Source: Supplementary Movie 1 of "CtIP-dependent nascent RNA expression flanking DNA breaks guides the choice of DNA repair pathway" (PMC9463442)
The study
The authors ask whether RNA made by RNA polymerase II plays a part in how human cells repair DNA double-strand breaks. They damage DNA with ionizing radiation or a laser, and block RNA polymerase II transcription with THZ1, an inhibitor of the kinase CDK7.

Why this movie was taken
It follows CtIP, a DNA end resection protein, tagged with GFP (green) in living cells (U2OS, according to the matching figure). Cells were pre-sensitized with BrdU, then nuclei were microirradiated with a 355 nm UV laser to make tracts of DNA damage. Left panel: DMSO (control). Right panel: THZ1 before irradiation; the movie description says 10 µM for 2 h, the figure legend 1 µM for 2 h, the methods 1 µM for 1 h. The right panel is blank in the first frame. Spinning-disk imaging, one image every 4 s for 10 min; the printed clock runs from 00:00 to 00:09 min, apparently hours:minutes. No scale bar is visible in the frames seen.

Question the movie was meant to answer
How does CtIP-GFP behave in nuclei after laser damage, and does THZ1 treatment make any difference?

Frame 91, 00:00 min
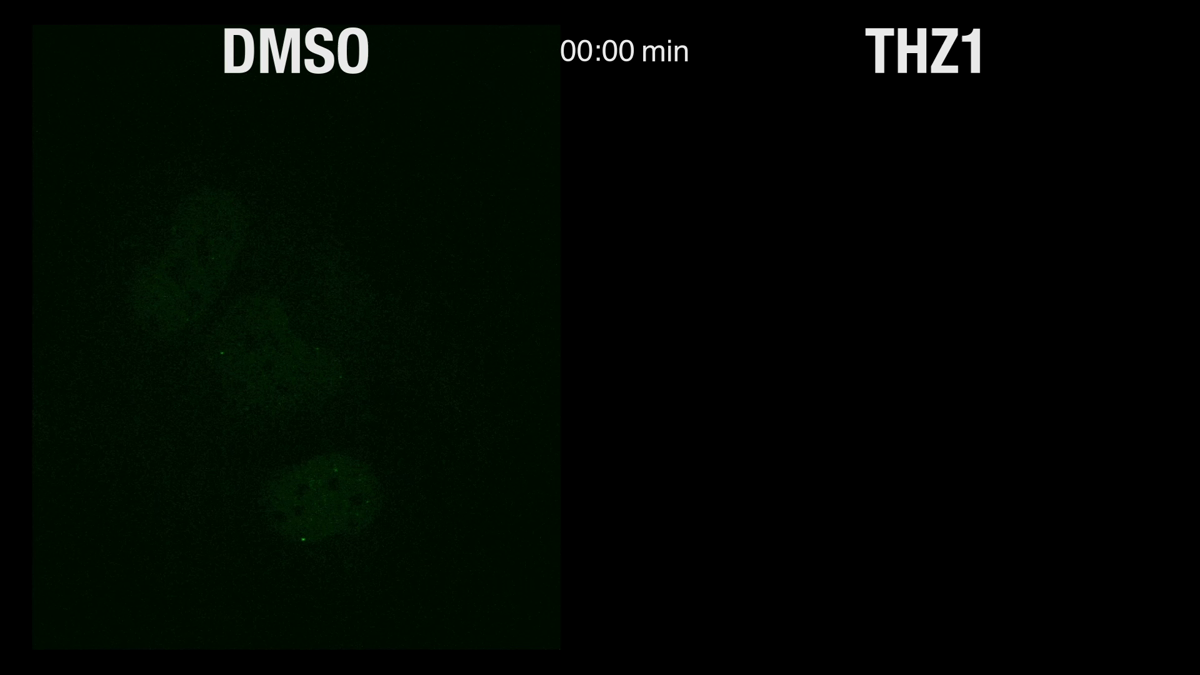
CtIP-GFP is still spread through the nucleoplasm of the control cells, with no line of accumulation to mark a laser track. At least three DMSO nuclei show a weak, diffuse signal. The brightest of them has dark holes that are probably nucleoli, from which CtIP-GFP is largely excluded, and a few tiny bright puncta. Those could be CtIP at spontaneous or replication-associated damage, or small protein aggregates; one frame cannot tell.

From other work, CtIP activates the MRE11 nuclease of the MRN complex at double-strand breaks. Resection of the 5′ strands then leaves 3′ single-stranded DNA, which RPA coats and homologous recombination uses. CDK phosphorylation favours this in S and G2, so neighbouring cells may respond unequally. BrdU in the DNA makes it break under 355 nm light, so recruited CtIP should gather along the laser track as the nucleoplasmic pool feeds it.

THZ1 tests whether that recruitment needs RNA polymerase II activity, because CDK7 phosphorylates the polymerase's C-terminal tail. CDK7 also activates cell-cycle CDKs, so an effect on CtIP need not come from lost RNA alone. The THZ1 panel is blank, which says nothing about CtIP in treated cells and leaves no baseline for them yet.

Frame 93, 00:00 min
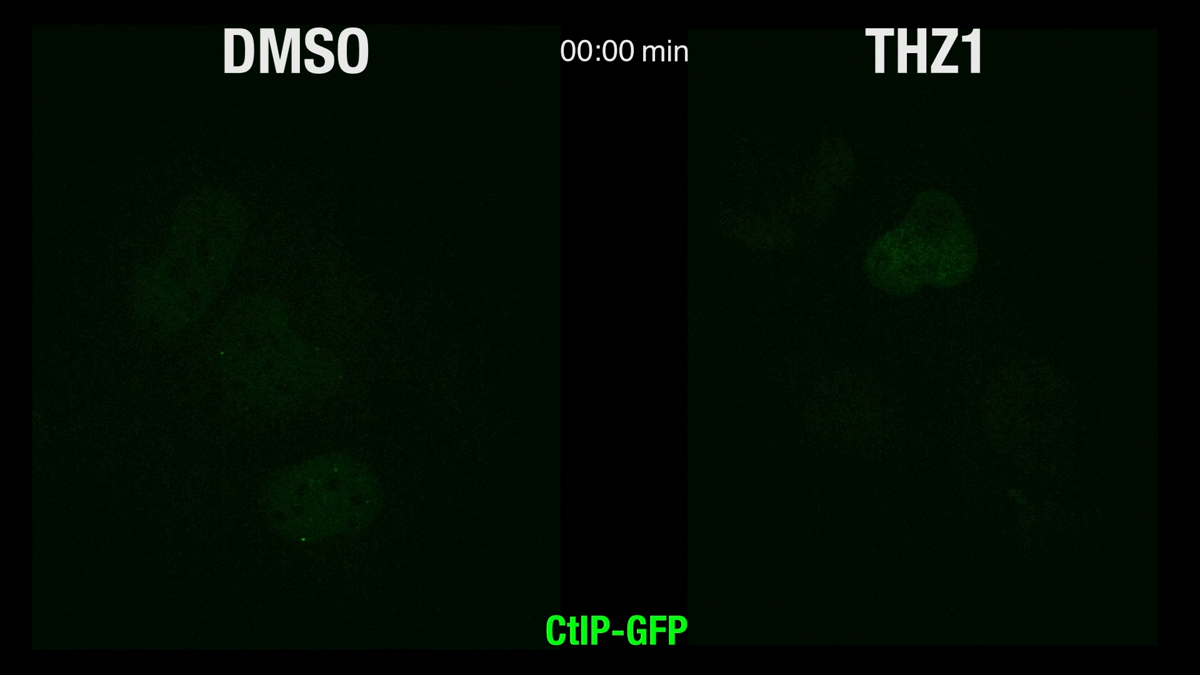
The THZ1-treated cells now have a baseline, and they still hold CtIP in the nucleus. One lobed nucleus carries a clear, finely granular CtIP-GFP signal, weaker in one lobe, while its neighbours are barely detectable. Their sudden appearance is just the panel starting, not recruitment. At least in the bright cell, THZ1 has not emptied the nucleoplasmic pool, so a later failure to form a track there could not be put down simply to missing CtIP. The uneven brightness between cells probably reflects reporter expression or focus, so each nucleus is best judged against its own starting level.

The control nuclei show no change: CtIP is diffuse, with no laser track in either condition. The control panel still holds the same exposure as before, so the unchanged puncta do not yet tell us whether they are stable CtIP structures or noise. With the clock still at 00:00, neither condition shows a damage response.

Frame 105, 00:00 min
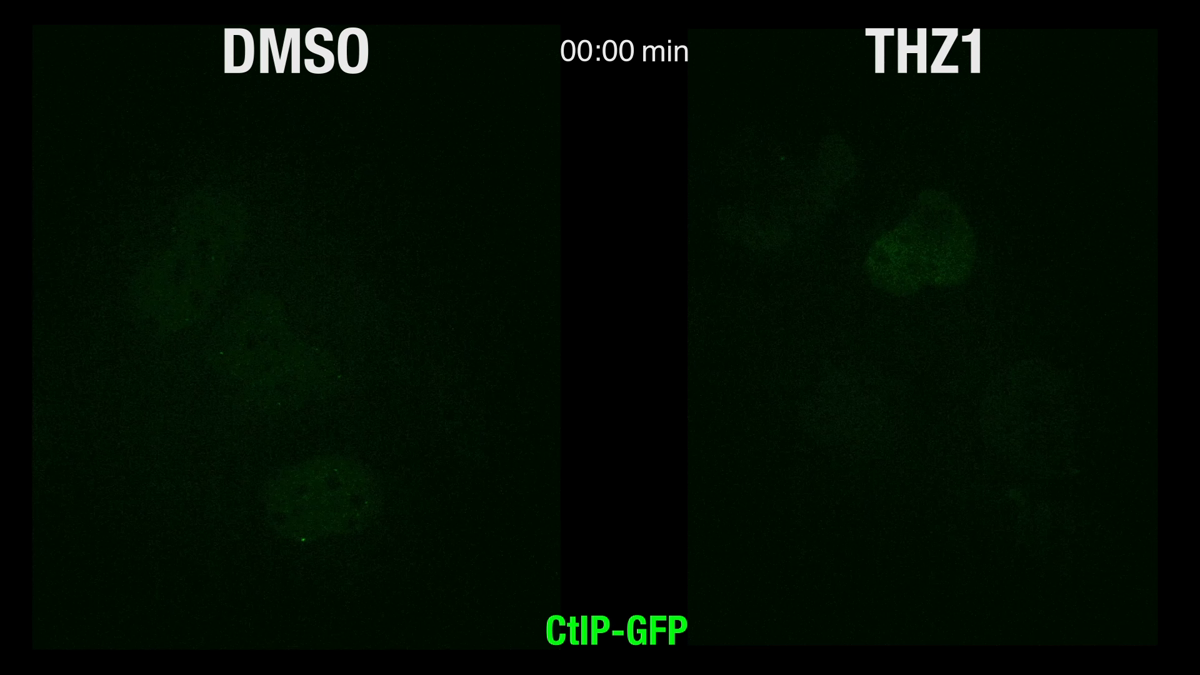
CtIP has not yet responded to damage in either condition: it remains spread through the nucleoplasm, with no track forming and no local clearing of the pool that would suggest recruitment. Nuclear signal is close to steady. The middle and brightest control nuclei may dim by less than a tenth, and the lobed THZ1 nucleus holds its level, so there is no sign of CtIP breakdown or of THZ1 draining the pool.

A new exposure now shows small puncta at the same positions in the brightest and middle control nuclei, with fainter ones in the uppermost. Camera noise would not repeat like this, so these are lasting CtIP structures, either damage sites already present or small aggregates. They do not line up, which fits structures already present better than fresh laser breaks. A lone faint speck near a dim THZ1-treated nucleus is too brief to interpret. With the clock still at 00:00, the absence of tracks says nothing yet about whether THZ1 impairs recruitment.

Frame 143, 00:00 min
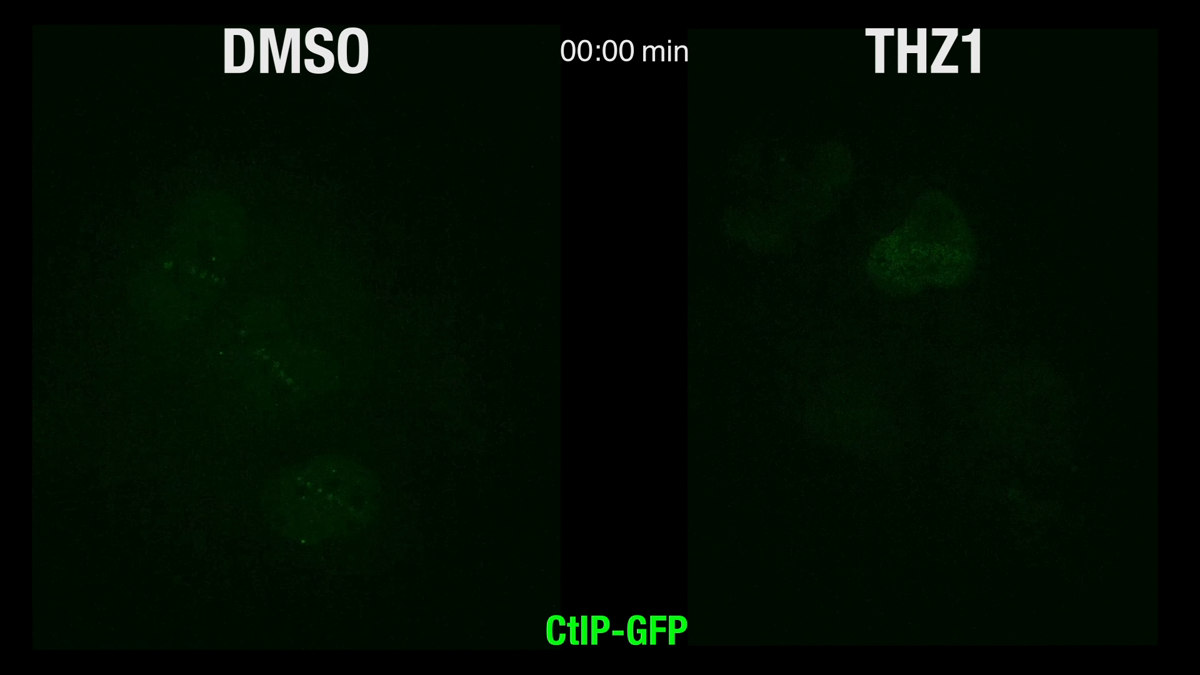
CtIP has begun gathering at laser damage in the control cells. All three clear DMSO nuclei now carry a row of CtIP-GFP beads, which started as barely visible dots and brightened over the interval. The older puncta stay put beside the rows, so these beads are new sites, matching the expected laser track. Their regular spacing probably reflects stepped laser spots, with chromatin perhaps adding patchiness. With the clock still under a minute, CtIP is probably arriving from the nucleoplasmic pool by binding early break factors such as MRN. Recruitment alone does not show that resection has begun.

The bright THZ1-treated nucleus keeps plenty of diffuse CtIP and has become more granular, with perhaps a faint, broad band across its middle but no distinct beads. Its dim neighbours show no track, though weak signal could hide one. This hints at slower or weaker recruitment under THZ1, but with one readable nucleus, and no mark of when the laser fired in each panel, a delay cannot be distinguished from a block.

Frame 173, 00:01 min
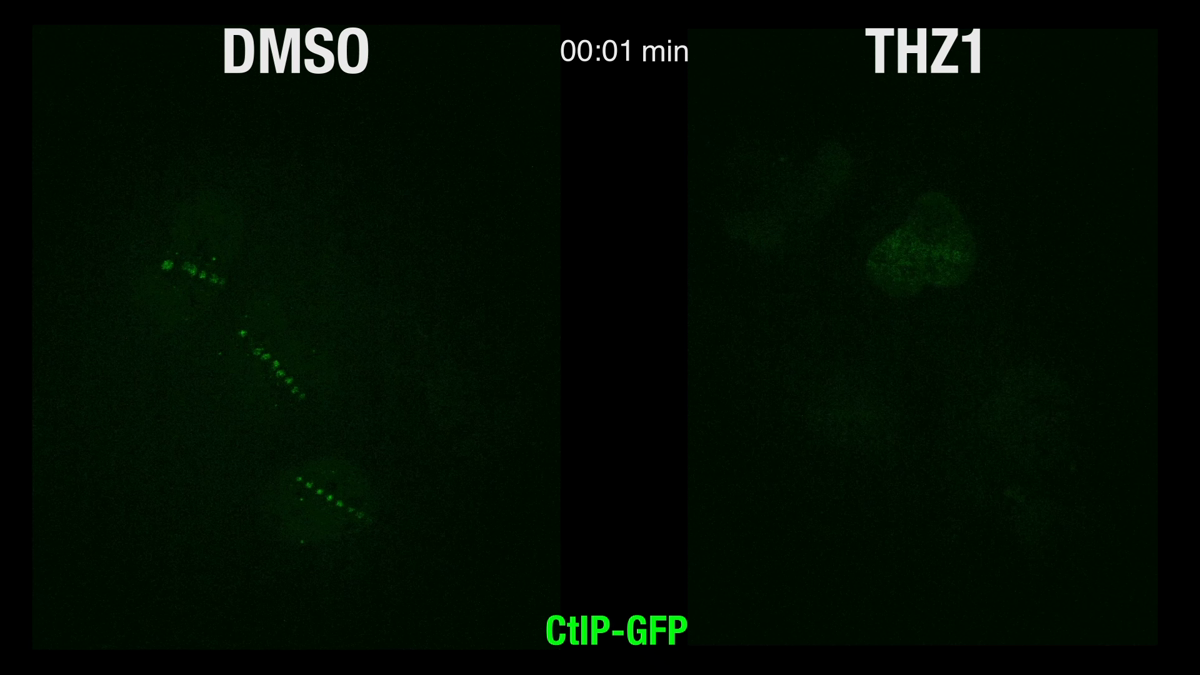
CtIP keeps loading onto the damage sites in the control cells: the beads along all three tracks brighten about three-fold or more, and no bead row is added. Capture at fixed lesions, with binding outpacing release, explains this better than CtIP foci drifting together. The diffuse pool falls only slightly, so most nucleoplasmic CtIP is still unbound. Older puncta in the middle control nucleus fade while its track grows, but new small puncta appear beside the uppermost track. CtIP there is probably also binding weaker damage just outside the laser spots, or breaks elsewhere that were too faint to see before.

In the bright THZ1-treated nucleus, the vague band has roughly doubled its contrast over the starting grain. It is broad and has no beads, but it lies across the nucleus like a laser track, so CtIP is probably being recruited there too. A barely detectable line may be starting in one dim neighbour. Recruitment under THZ1 thus appears weaker rather than absent, although lower damage could give the same picture, and CtIP accumulation still does not measure resection.

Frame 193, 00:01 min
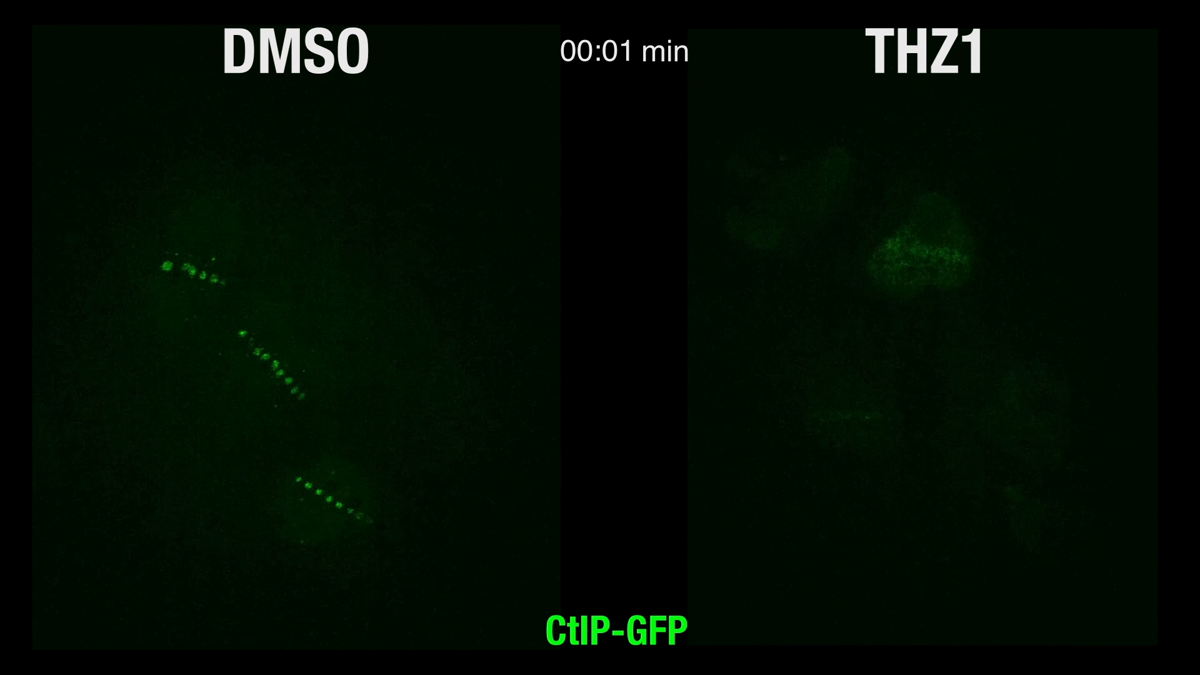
CtIP is now clearly accumulating along laser tracks in the THZ1-treated cells, so CDK7 inhibition has not abolished recruitment here. In the lobed nucleus the band sharpens into a granular stripe while the nucleoplasm below it dims slightly, as expected if the diffuse pool feeds the damage. One very dim neighbour now shows a definite thin line.

The THZ1 stripe remains weaker and less cleanly beaded than the control tracks. CtIP may be binding more slowly or at fewer sites when transcription or CDK activity is reduced, but a different focal plane or uneven damage could give the same picture.

The control lesions are still loading strongly: their beads gain about 40% and stay fixed, so binding has not yet come into balance with release. More puncta appear around the uppermost track, while older ones beside the lowest track keep fading. CtIP is therefore gathering at small sites outside the main spots in one nucleus, even as some earlier structures lose it, bleach or leave focus.

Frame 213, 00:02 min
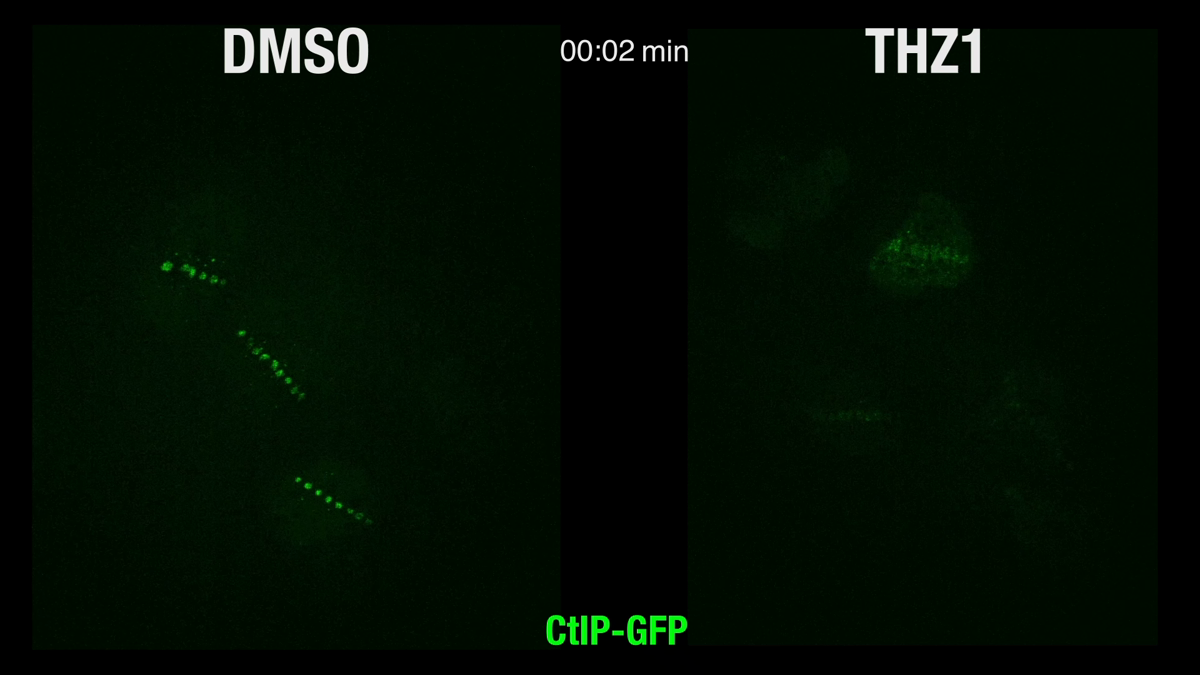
CtIP is still loading onto damage in both conditions, but the control tracks are slowing. Control beads gain only about 10–20% over this interval, against about 40% over the previous one, as expected when binding and release approach balance. In the lobed THZ1-treated nucleus the stripe gains about a fifth and resolves into a row of small beads, and the faint line in the dim neighbour gains about two-fifths as it becomes longer and more beaded. CtIP is therefore gathering at discrete sites under THZ1 too, so the poor beading I noted earlier was at least partly a matter of time or contrast.

CtIP also appears at a small cluster of sites in a third treated nucleus, which had none at the start. The cluster runs roughly at right angles to the other treated tracks, so it could be a weak laser track or scattered damage.

The treated tracks remain weaker and, in the lobed nucleus, still sit in abundant diffuse CtIP, so a shortage of CtIP is an unlikely limit there. Fewer or weaker binding sites, perhaps from reduced transcription or CDK activity, would fit, but so would a lower laser dose.

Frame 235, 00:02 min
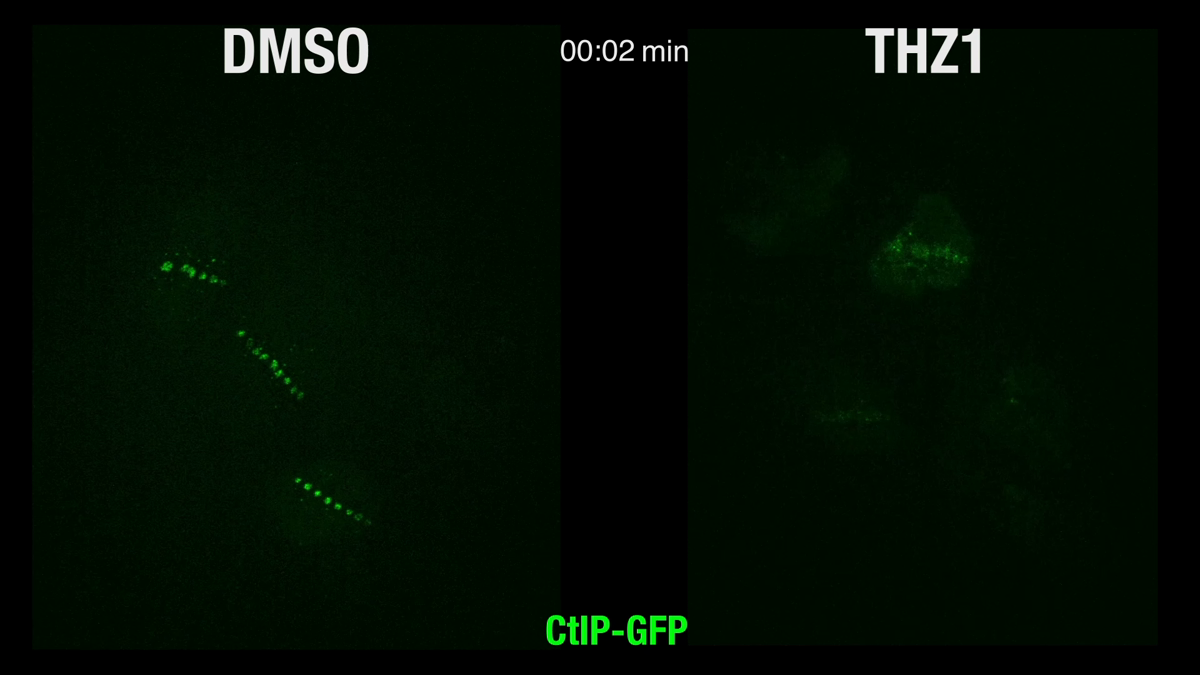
CtIP is close to its plateau at two control lesions and still loading under THZ1. The uppermost and middle control tracks gain less than 5%, while the lowest still gains about a seventh. CtIP stays concentrated at fixed damage sites, probably by continual exchange with the remaining free pool rather than permanent attachment, which this movie cannot test.

In the lobed THZ1-treated nucleus, the stripe gains about another seventh while diffuse CtIP remains around it. CtIP also gathers at small puncta off the stripe, near the nuclear edge and below the track. They were absent at the start and brighten over successive exposures, and a spot strengthens in the third nucleus as well, so this is probably new recruitment rather than old structures. The uppermost control nucleus has built similar puncta around its track, so off-track binding is not peculiar to THZ1. Stray laser light or spread of the damage response could explain it.

The other treated track gains only about a tenth and stays faint. Treated cells are therefore still climbing toward a lower level, which fits reduced CtIP binding better than a pure delay, although unequal laser damage remains possible.

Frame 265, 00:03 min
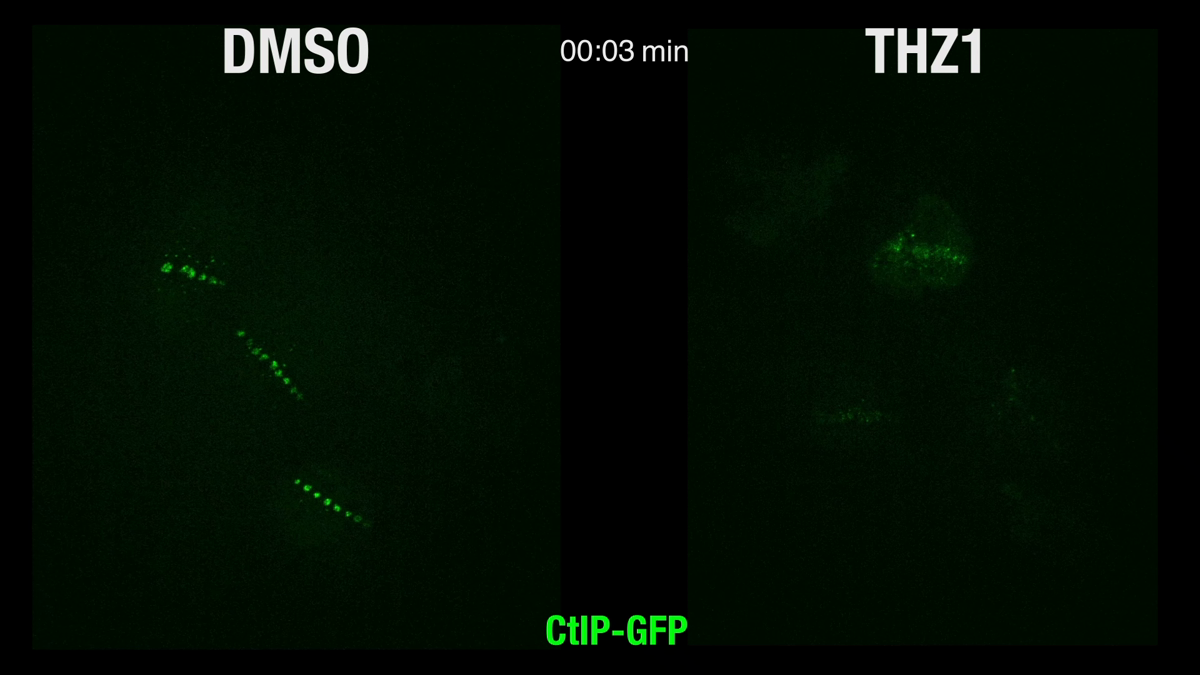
CtIP is still accumulating slowly in the treated cells while the control tracks pass through their plateau. The lowest control track gains a little, the uppermost holds, and the middle one loses about a tenth, with the same beads in the same places and no sign yet of wholesale release. Several control beads look like small clusters or rings rather than solid dots, including the outermost bead of the uppermost track. CtIP may be binding several break clusters within each laser spot, or mainly around a heavily damaged core, though this is near the resolution limit. Around the uppermost track, the small puncta formed since irradiation persist, so CtIP also occupies many minor sites outside the laser spots.

In the lobed THZ1-treated nucleus, the stripe gains about another tenth amid diffuse CtIP, and the neighbour's line strengthens by nearly a fifth. The treated cells are therefore slower to reach their plateau as well as lower, although unequal laser damage could still contribute. In the third nucleus, several foci now form a short, crooked row with a few others scattered beside it. They arose after the start, so they are probably recruitment sites, but whether they mark a laser path is unclear.

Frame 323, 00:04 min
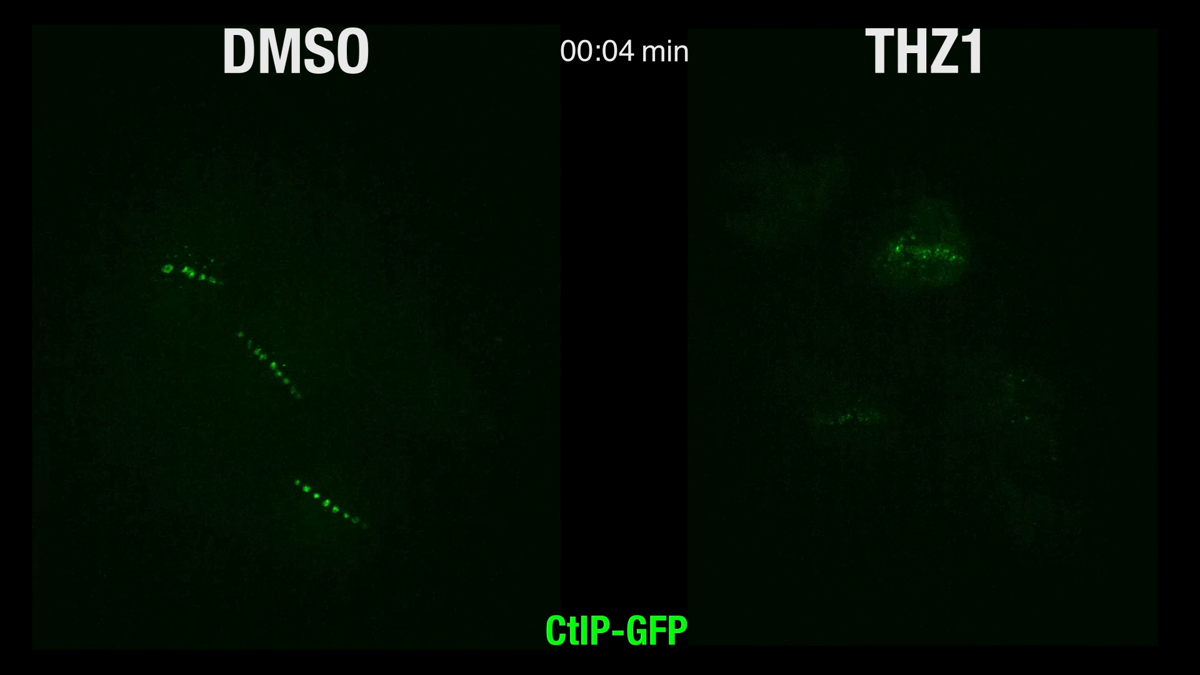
CtIP has passed its peak in two of the three control nuclei. The middle track loses nearly a quarter of its contrast and the uppermost about an eighth, while the lowest barely changes and all beads keep their positions. Uniform bleaching should affect all three similarly. Net release is possible as breaks are processed, but the diffuse signal in the middle nucleus falls as well, so released CtIP is not visibly returning to the nucleoplasm. A drift of that nucleus out of focus, or local loss of fluorescent protein, would explain this better. The puncta flanking the uppermost track also weaken, and its outermost bead still looks hollow, which supports CtIP lying around a heavily damaged core.

Under THZ1, the lobed nucleus's stripe reaches its plateau, but one focus at its end roughly doubles in brightness, so CtIP keeps concentrating at a few strong sites. This nucleus also begins to narrow in the image, from rounding, rotation or a focus change. The neighbour's track levels off, still faint. In the third nucleus, several foci become bright and distinct, so they are real CtIP sites rather than noise. As controls dim, any narrowing of the gap would not by itself mean that treated cells are catching up.

